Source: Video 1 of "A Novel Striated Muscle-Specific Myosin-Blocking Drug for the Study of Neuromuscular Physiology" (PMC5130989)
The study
The authors study how nerve signals are passed to muscle in the mouse diaphragm. They stimulate the phrenic nerve at different rates and compare electrical recordings, muscle force or shortening, and calcium signals. They also test drugs meant to stop muscle movement during recording.

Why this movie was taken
To measure contraction optically in the whole, intact diaphragm rather than in cut strips. Adult diaphragm (control mice are Balb/C, 3-4 months old) is dissected, pinned in a dish and filmed in brightfield; there is no fluorescent marker. The left phrenic nerve is drawn into a suction electrode and stimulated tonically for 30 s. Five panels, left to right: 1, 10, 20, 40 and 100 Hz. For analysis, the distance between two contrasted regions, usually blood vessels, is tracked along the muscle fibres. The caption mentions no movement-blocking drug. Recording was at 25 frames per second; a clock in seconds is at top right. No scale bar is visible, and the moment stimulation starts is not stated.

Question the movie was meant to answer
How does the muscle move during stimulation at each frequency, and how does its shortening behave over the stimulation period?

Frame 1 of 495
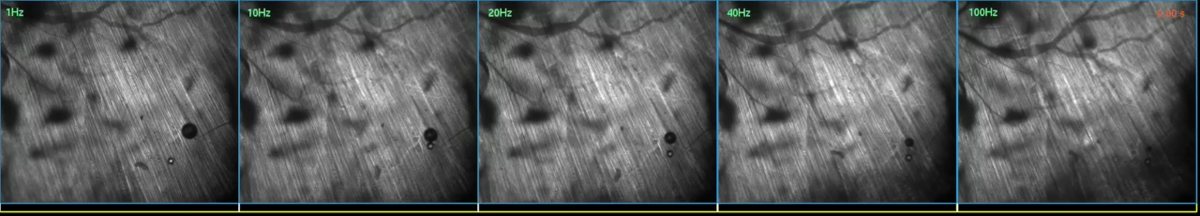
The diaphragm here is a sheet of long, parallel muscle fibres, seen as fine oblique striping and crossed by branching vessels that probably stand out because residual blood absorbs light. Each phrenic motor axon drives a group of fibres, its motor unit. A nerve impulse releases acetylcholine at the endplates, and the resulting muscle action potential triggers calcium release from the sarcoplasmic reticulum. Calcium binding to troponin lets myosin pull on actin until the calcium is pumped back. In mouse diaphragm, which is mostly fast fibres, this cycle is brief, so 1 Hz should give separate twitches, while rising rates should leave less time to relax and merge twitches towards a fused tetanus. Holding that shortening for 30 s tests transmitter supply, axon and fibre excitability, calcium release and the cross-bridges together; movement alone cannot say which one fails.

At time zero the fibres are probably at rest: they run straight and in focus, with no obvious bunching, although one frame cannot prove relaxation. The same vessel branches recur in all five panels, so this is probably one muscle tested repeatedly, and earlier trials could influence later ones. The 100 Hz field sits slightly displaced, so each panel needs its own resting vessel spacing as baseline.

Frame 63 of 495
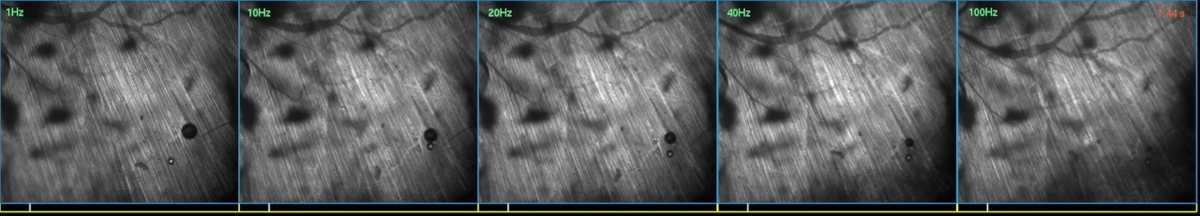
The muscle is still at rest, which now supports the first note's guess. Over about 7.4 s on the clock, the spacing along the fibres between the main vessel trunk and a small dark speck lying on the fibres changes by less than 0.5% in all five trials, and the fibres stay straight and in focus. At 40 or 100 Hz, repeated calcium release should hold fast fibres shortened, so the stillness there means the nerve drive has not started, rather than that a tetanus was missed. Lower rates are also covered: samples come every 0.12 s, so a run of 1 or 10 Hz twitches would have been caught partway at least several times, and none was.

The dissected diaphragm has lost its breathing drive from the brainstem, so it should stay quiet until the phrenic nerve is stimulated. The sheet also shows no slow drift or contracture, which suggests the fibres are keeping resting calcium low. This gives each trial a stable baseline length from which to measure shortening.

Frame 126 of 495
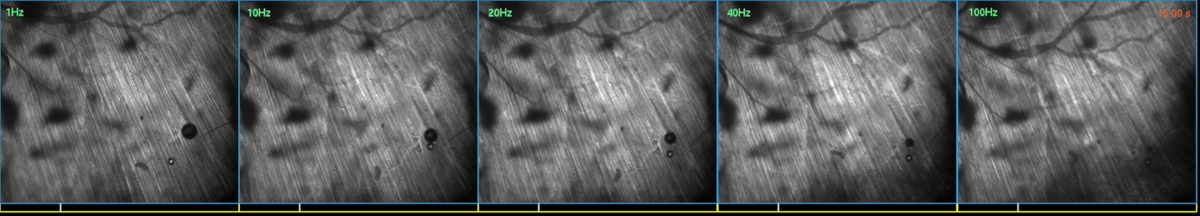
The muscle remains at rest up to 15.0 s on the clock, with no sign yet of nerve-driven contraction in any of the five trials. Between the main vessel trunk and a speck on the fibres, spacing stays within about 0.2% of its mean in every sample, and no sample shows the sudden displacement or defocus that a twitch would bring. Fifteen seconds of 1 Hz drive would give about fifteen twitches, and it is implausible that sampling every 0.12 s missed them all, so the nerve is probably unstimulated at every rate.

The fibres also show no visible spontaneous twitching or slow contracture over these 15 s. Their membranes are therefore probably staying polarised, with calcium held in the sarcoplasmic reticulum, although stillness alone cannot show that nerve and endplates are ready to respond. Because resting length is not drifting, a later change in vessel spacing along the fibres can more safely be attributed to stimulation.

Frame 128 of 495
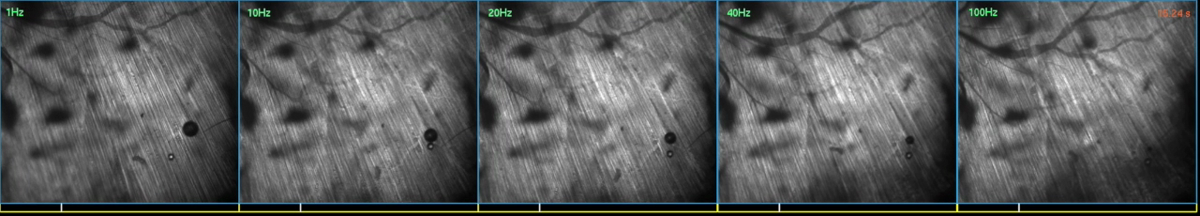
The first contractions now appear, in the 1 Hz trial and at the same sample in the 40 Hz trial. Fibres in both are at resting length at 15.12 s but shortened by about 5% at 15.24 s. At 1 Hz the main vessel trunk and a speck farther along the fibres move towards each other, the trunk rather more than the speck, so the tissue between them has shortened instead of the whole sheet sliding. Slight softening of the fibre striping probably reflects tissue moving through the focal plane as fibres thicken.

At 1 Hz this is probably a twitch from the first phrenic impulse, with one brief calcium release engaging cross-bridges in many motor units together. Mouse diaphragm twitches peak in about 13 ms at 30 °C [PMC7545010], so this sampling cannot tell shortening from early relaxation. At 40 Hz several impulses could already have arrived. The 10, 20 and 100 Hz muscles are still at rest, probably because stimulation starts at slightly different moments across trials.

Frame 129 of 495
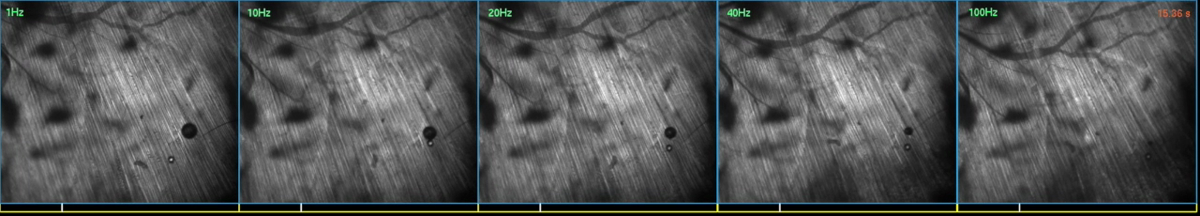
The 1 Hz fibres are relaxing while nerve-driven shortening begins at 10, 20 and 100 Hz and deepens at 40 Hz. At 1 Hz, the vessel trunk and the speck move apart again, shortening falls from about 5.5% to 1.6%, and the striping sharpens. This return within about 0.12 s supports the earlier reading of a single twitch: calcium is probably being pumped back into the sarcoplasmic reticulum and cross-bridges are detaching, with no second impulse due for about a second.

At 10, 20 and 100 Hz the fibres have gone from rest to about 7, 9 and 11% shortening in one sample, and at 40 Hz from 5 to 13%. In each, both the trunk and the speck move towards the tissue between them, so the fibres are shortening locally. The onsets fall within one sample of each other, as expected from small differences in stimulus start. At 40 and 100 Hz, several impulses could have arrived in this interval, so calcium release and force are probably summing; at 10 Hz, only one or two could have. One sample cannot yet separate a twitch from a fused contraction.

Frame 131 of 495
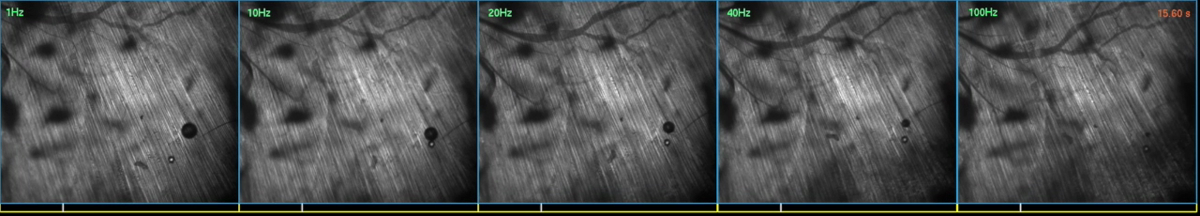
The muscle is now separating by stimulation rate: the 1 Hz fibres rest between impulses, the 10 Hz fibres shorten and partly re-lengthen, and the fibres at 20, 40 and 100 Hz keep shortening. At 10 Hz, shortening rises from 7 to 8% and then drops to about 5.5%, as expected if calcium is cleared and cross-bridges detach between impulses. This makes an unfused response likely there.

At 40 and 100 Hz, shortening reaches about 19% by 15.60 s, with the second step much smaller than the first; the speck on the fibres does most of the moving and the main vessel trunk much less. New calcium release is probably outpacing its removal, so activation sums and the fibres take up elastic slack. No relaxation shows, but three samples cannot prove full fusion.

At 20 Hz, shortening climbs from 9 to 15%, as large a gain as at 40 Hz over this interval though from a lower start. The rise shows no backward step, unlike at 10 Hz, so calcium from successive impulses is probably already overlapping substantially.

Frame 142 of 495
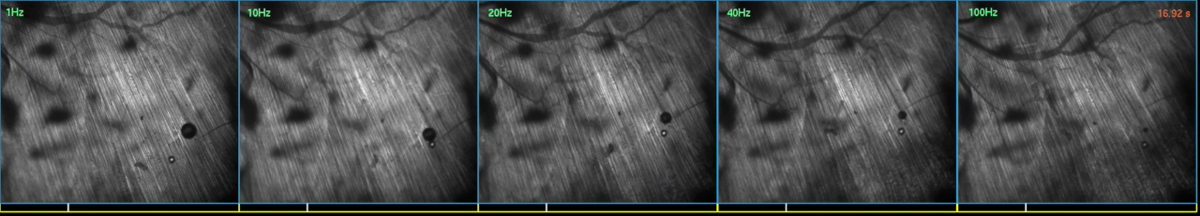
The muscle is settling into different modes of contraction, with the 10 Hz fibres alternating between shortened and partly re-lengthened states while those at 20, 40 and 100 Hz stay shortened. At 10 Hz, shortening swings between about 4 and 9%, while nearby fibre striping softens and sharpens. This strengthens the case for unfused contraction: fibres remove much of each calcium load before the next impulse.

At 100 Hz shortening nears a plateau at about 23%. At 40 Hz it is still growing, from 19 to about 25%, and at 20 Hz from 15 to 19%. At 20 Hz any ripple is no more than a few tenths of a percent, so successive calcium releases are probably overlapping enough for near-fusion. No early collapse of nerve-driven contraction is visible over this 1.3 s.

The 1 Hz fibres give a second twitch at 16.20 s, caught at about 2% shortening and nearly gone a sample later. The smaller size probably reflects the moment sampled rather than a weaker response. Transmission has therefore followed both impulses, with full rest between them.

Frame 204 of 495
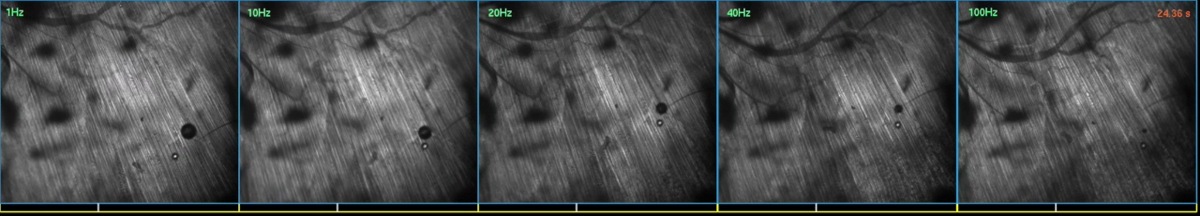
The muscle sustains nerve-driven shortening over these 7.4 s, and at 20 and 40 Hz it slowly adds more. At 40 Hz shortening grows from about 25 to 32%, most of it before 22 s; at 20 Hz it grows from 19 to 23%, more gradually. A speck and a bubble lying on the fibres make the same advance, so independent bubble drift is unlikely. The slow phase may reflect potentiation, since in fast muscle myosin light-chain phosphorylation raises calcium sensitivity [PMC9718938], or slower calcium removal, or tissue creep.

At 100 Hz, the fibres hold about 23% without comparable gain, then begin to slip back after about 23 s, to 22% by 24.36 s; a bubble farther along the fibres has been receding since about 19 s. This is an early sign of fade at the highest rate. It could come from transmitter depression, failing excitation or muscle fatigue.

The 10 Hz fibres still alternate between about 4 and 9% shortening, so relaxation between impulses persists. The 1 Hz fibres keep twitching about every 0.92 s on the clock, caught at up to 7% shortening, and return to near rest each time, so each impulse is still being transmitted.

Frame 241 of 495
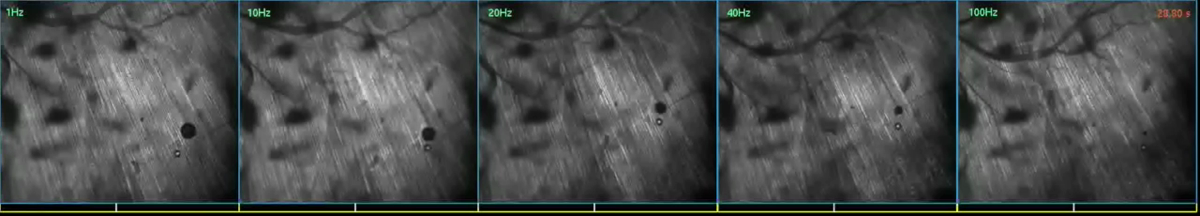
The muscle still contracts at every rate about 13 s into stimulation, but the 100 Hz fibres are clearly fading. Their shortening falls from about 22 to 19%, with a speck and a bubble on the fibres both receding from the main vessel trunk. Fading first at the fastest rate fits a loss of transmission or excitability, since high rates demand the most of terminals and axons; weaker calcium release or force would look the same.

At 20 Hz the fibres still gain slightly, from 23 to 24%. At 40 Hz they hold about 32%, so the earlier slow gain has levelled off; a bubble farther along is already slipping back a little. Steady length could also hide a modest loss of force.

At 10 Hz shortening swings repeatedly between about 5 and 9%. The peaks are unchanged but the fibres re-lengthen a little less between impulses than before, which suggests slower calcium re-uptake or cross-bridge detachment. The 1 Hz fibres give five more twitches about 0.92 s apart and rest between them. The final loss of striping affects every trial and looks like compression, not thickening.

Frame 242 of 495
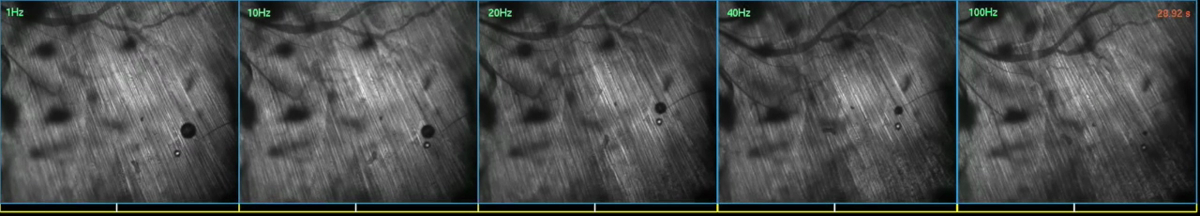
The 10 Hz fibres are more shortened at 28.92 s than at 28.80 s, so nerve impulses are still producing distinct activation cycles nearly 14 s into stimulation. Shortening rises from about 7 to 8.6%: a speck far along the fibres moves clearly towards the main vessel trunk, while the trunk moves much less. This gradient indicates local shortening, not a shift of the sheet. The fibres must still clear enough calcium between impulses to partly re-lengthen. Because the 0.12 s interval slightly exceeds the 0.1 s stimulus period, these are probably two phases of successive cycles, and the step cannot measure shortening speed.

At 20, 40 and 100 Hz, the landmarks barely move, as expected if overlapping calcium release keeps cross-bridges engaged; the slow 100 Hz fade is too gradual to show in one step. The 1 Hz fibres rest between impulses. Fibre striping returns in all five trials at once, supporting the earlier compression reading.

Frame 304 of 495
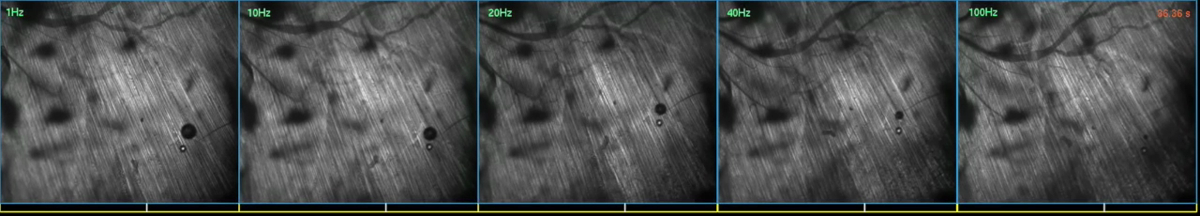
About 21 s into the train, the 40 and 100 Hz fibres are losing shortening while the lower rates hold. At 100 Hz shortening falls from about 19 to 15%, leaving roughly two thirds of its earlier 23%; at 40 Hz it falls from 32 to 30%. A speck and a bubble on the fibres both recede along them, so bubble drift cannot explain it. Faster stimulation thus brings earlier and deeper fade, as failing transmitter release or excitation would predict, although weaker calcium release or cross-bridge force remains possible.

At 20 Hz the fibres are near their maximum, about 25%, with no clear loss. At 10 Hz the swings have narrowed: the fibres still peak near 8 to 9% but now re-lengthen only to about 6%. Transmission continues, but incomplete relaxation between impulses is growing, probably because calcium clearance or cross-bridge detachment has slowed. Samples this sparse cannot give the shape of each cycle.

The 1 Hz fibres keep twitching about every 0.92 s and return close to rest each time.

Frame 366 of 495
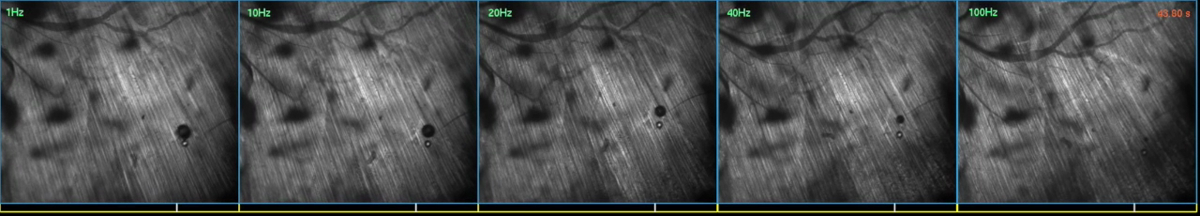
The 40 Hz fibres are giving up shortening between about 21 and 29 s into the train, from 30 to 25%, so their contraction is fading gradually rather than collapsing. A speck and a bubble on the fibres recede from the main vessel trunk, which shifts less, so this is local re-lengthening. The 100 Hz fibres fade more slowly now, from 15 to 13%, having already lost much of their response. At 20 Hz a milder fade begins, from 25 to 23.5%. Falling transmitter release, failed axon or fibre excitation, or weaker calcium release and cross-bridge force could each do this.

At 10 Hz the peaks stay near 9% while the troughs rise from about 6 to 7.5%. The swings shrink because the fibres relax less between impulses, not because the twitches fail to shorten them.

The 1 Hz fibres twitch nine more times, the last caught at 43.80 s with about 6% shortening. Its timing fits the regular interval of about 0.92 s counted from the first twitch, so transmission at this rate still follows every impulse.

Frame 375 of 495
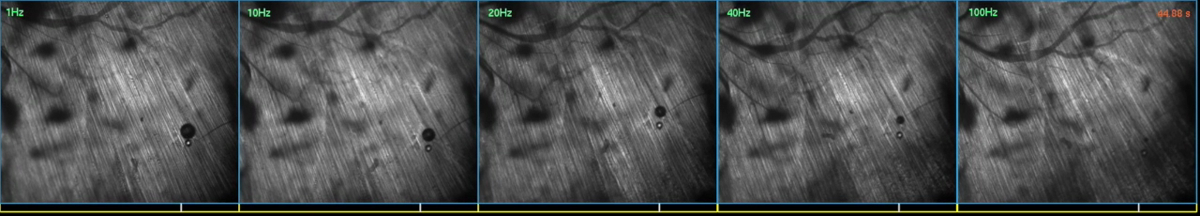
The nerve drives the muscle until about 29.5 s into the train, when the 10 Hz fibres begin their final relaxation. The 1 Hz fibres relax from the twitch at 43.80 s, then give another at 44.76 s with about 6% shortening, already falling at 44.88 s. A single impulse therefore still triggers calcium release and rapid re-uptake, as at the start.

The 10 Hz fibres cycle within a narrow range, about 8 to 9% shortening, until 44.64 s. They then fall to 6.7% at 44.76 s and 4.5% at 44.88 s, below any trough since early in the train. The speck and bubble recede from the main vessel trunk and the striping softens. This is more likely the end of stimulation than another cycle.

At 20, 40 and 100 Hz, the fibres hold about 23, 25 and 13% shortening, and the slow fade adds little over 1.1 s. Those trials show no abrupt re-lengthening, so their trains are probably still running; stop times differ slightly between trials, as start times did.

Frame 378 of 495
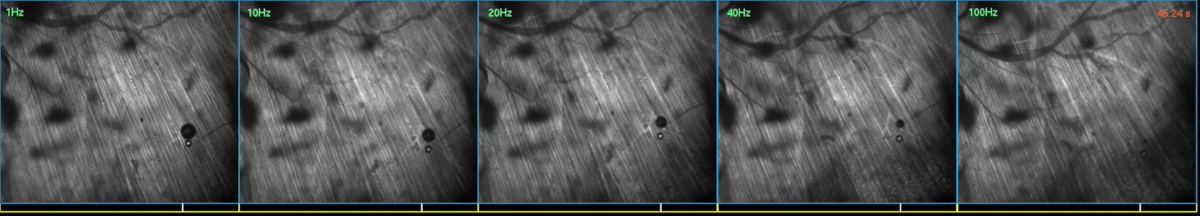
The 20, 40 and 100 Hz fibres are all relaxing about 30 s after contraction began, so the stimulus trains have probably ended. At 20 Hz, shortening falls from 23 to about 13% between 44.88 and 45.24 s, as the speck and the main vessel trunk both move away from the tissue between them. A fine crossing vessel sharpens as the tissue settles into focus. With no new calcium release, the pumps are probably emptying the cytosol, cross-bridges are detaching, and elastic recoil is re-lengthening the fibres. This takes several samples, slower than the first 1 Hz twitch's return. In fast muscle, prolonged activity can slow calcium clearance and cross-bridge detachment.

The 100 Hz fibres start at about the same time, from a smaller shortening, and fall from 13 to 10%. The 40 Hz fibres hold 25% until 45.00 s, then drop to 20%. A slightly later stop is the simplest explanation for that lag.

The 10 Hz fibres no longer cycle and creep from 4.5 to 3.5% shortening, completing their relaxation. The 1 Hz fibres finish their last twitch and rest.

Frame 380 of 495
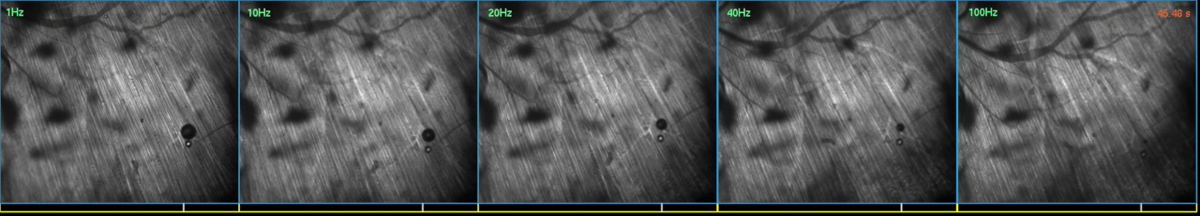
The 40 Hz fibres are now clearly relaxing, which confirms the start seen in the last note. Between 45.24 and 45.48 s their shortening falls from 20 to 13%, as a speck on the fibres and the main vessel trunk move apart. This is far faster than the 40 Hz fade over the preceding seconds, so loss of nerve drive at the end of the train is likelier than further fatigue.

The 20 Hz fibres slow down, from 13 to 10%, and the 100 Hz fibres continue from 10 to 8%, so by now all three have lost most of the shortening they will give up quickly. The 10 Hz fibres creep at about 3.4% and the 1 Hz fibres rest. The higher-rate fibres lose half of their remaining shortening in roughly 0.3 s, slower than a 1 Hz twitch. Heavier calcium loading could cause this: in fast muscle, parvalbumin speeds relaxation by binding calcium, but fills during long tetani, leaving clearance to slower pumps [PMC9138604]. Stop times are unmarked and samples are 0.12 s apart, so a difference between 40 and 100 Hz cannot be claimed.

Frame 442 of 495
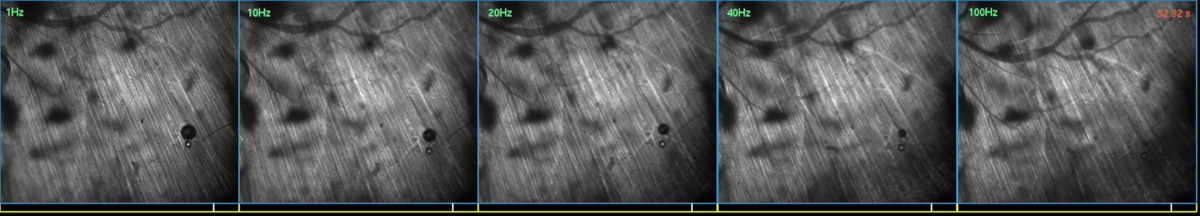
The muscle is completing relaxation, quickly at first and then with a slow tail, but it does not fully regain its starting length after the higher rates. At 40 Hz, shortening falls from about 13 to 8% by 46.7 s, then creeps to 7%, and the striping sharpens as the tissue settles into focus. At 20 Hz it falls from 10 to about 6%, and at 100 Hz from 8 to about 6%, with most of the change also before 47 s. The fast phase probably reflects calcium re-uptake and cross-bridge detachment; the tail could be residual calcium clearance or passive recoil of connective tissue.

The remaining 6 to 7% could mean that a slack, pinned sheet has little to stretch it back, or that some cross-bridges stay attached; movement alone cannot separate these. The 10 Hz fibres creep from about 3.4 to 1.7%, and the 1 Hz fibres sit within 1% of their starting length.

No renewed contraction appears in any trial, supporting the end of nerve drive; the stillness cannot show whether transmission has recovered.

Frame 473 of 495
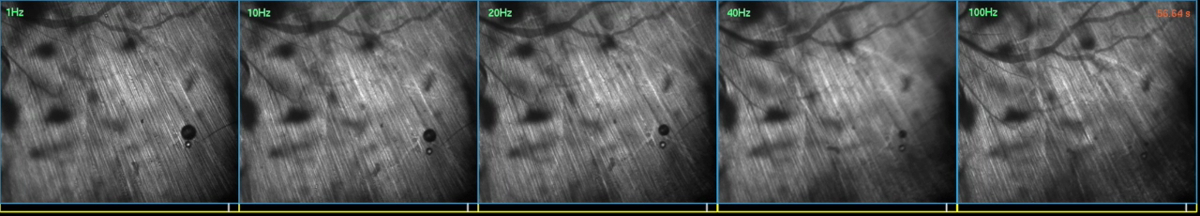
The muscle stays quiet from 52.92 to 56.64 s, about 8 to 11 s after the trains probably ended. In all five trials the spacing between the main vessel trunk and a speck on the fibres changes by only a few tenths of a percent. The slow re-lengthening tail has therefore nearly ended, with the 20, 40 and 100 Hz fibres still about 6 to 7% shorter than before stimulation and the 10 Hz fibres about 1.5% shorter. With no nerve impulses arriving, the fibres are probably holding calcium in the sarcoplasmic reticulum near resting levels, and passive slack could account for the residual shortening. A small lasting contracture cannot be excluded. No trial shows spontaneous twitching, even after 30 s of drive at 100 Hz.

This steadiness says nothing about whether transmitter stores, excitability or force have recovered, which would need a test impulse. In the last sample the distal 40 Hz fibres lose their striping while spacing along the fibres hardly changes, so movement through focus is likelier than renewed contraction.

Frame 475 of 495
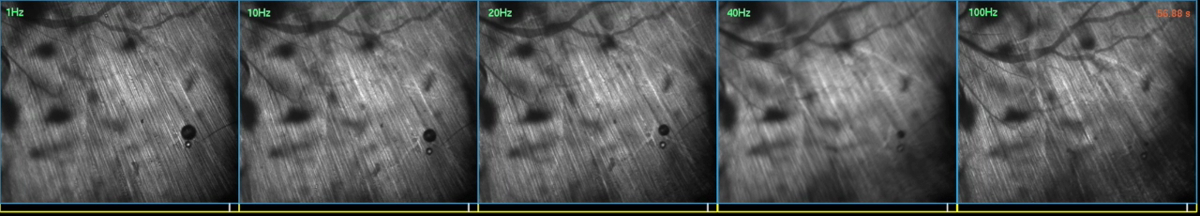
The muscle remains at rest from 56.64 to 56.88 s, and the only change, in the 40 Hz trial, looks like passive movement of the preparation rather than renewed contraction. There, the vessel trunk, the fork and a dark spot among the fibres all shift by a similar small amount, with their spacing changing by about 1% at most, close to the error of reading blurred landmarks. Nerve-driven shortening at this rate changed the same spacing by 25 to 32%. The striping softens across the whole sheet, and a fine crossing vessel smears out at 56.76 s and partly returns, as expected if the tissue moves or tilts through focus. Bath disturbance or an operator touching the dish or focus is probably the cause, although a weak contraction elsewhere pulling the sheet cannot be excluded.

The loss of striping in the last note was probably the start of this displacement. In the other four trials the landmarks stay still, consistent with quiet nerve and fibres.

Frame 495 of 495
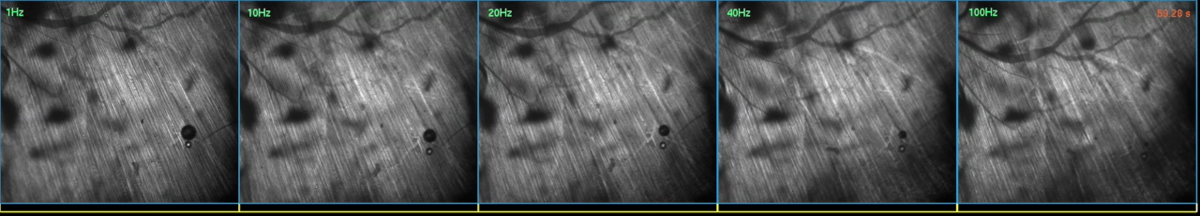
The muscle ends the recording at rest, and the disturbance in the 40 Hz trial proves brief and reversible. Its striping, fine crossing vessel and vessel fork are largely sharp again by 57.24 s, with small shifts of the whole field continuing until about 58 s. The blur lasted much longer than the first 1 Hz twitch took to return, and left no clear change in landmark spacing along the fibres. This favours passive movement or a focus shift over a single twitch, although a brief pull from muscle outside the field remains possible.

In the other trials, vessels and fibres stay still, as expected if the nerve is silent and calcium is back in the sarcoplasmic reticulum. Across the movie, then, fibres twitched regularly at 1 Hz, cycled incompletely at 10 Hz with progressively less relaxation, and stayed shortened at 20–100 Hz. Fade was slight at 20 Hz, gradual at 40 Hz and earliest and deepest at 100 Hz. After 20–100 Hz the fibres remained about 6 to 7% shorter than at the start, through slack or a small contracture. Movement alone cannot place the fade at the nerve terminal, the fibre membrane or the contractile machinery.

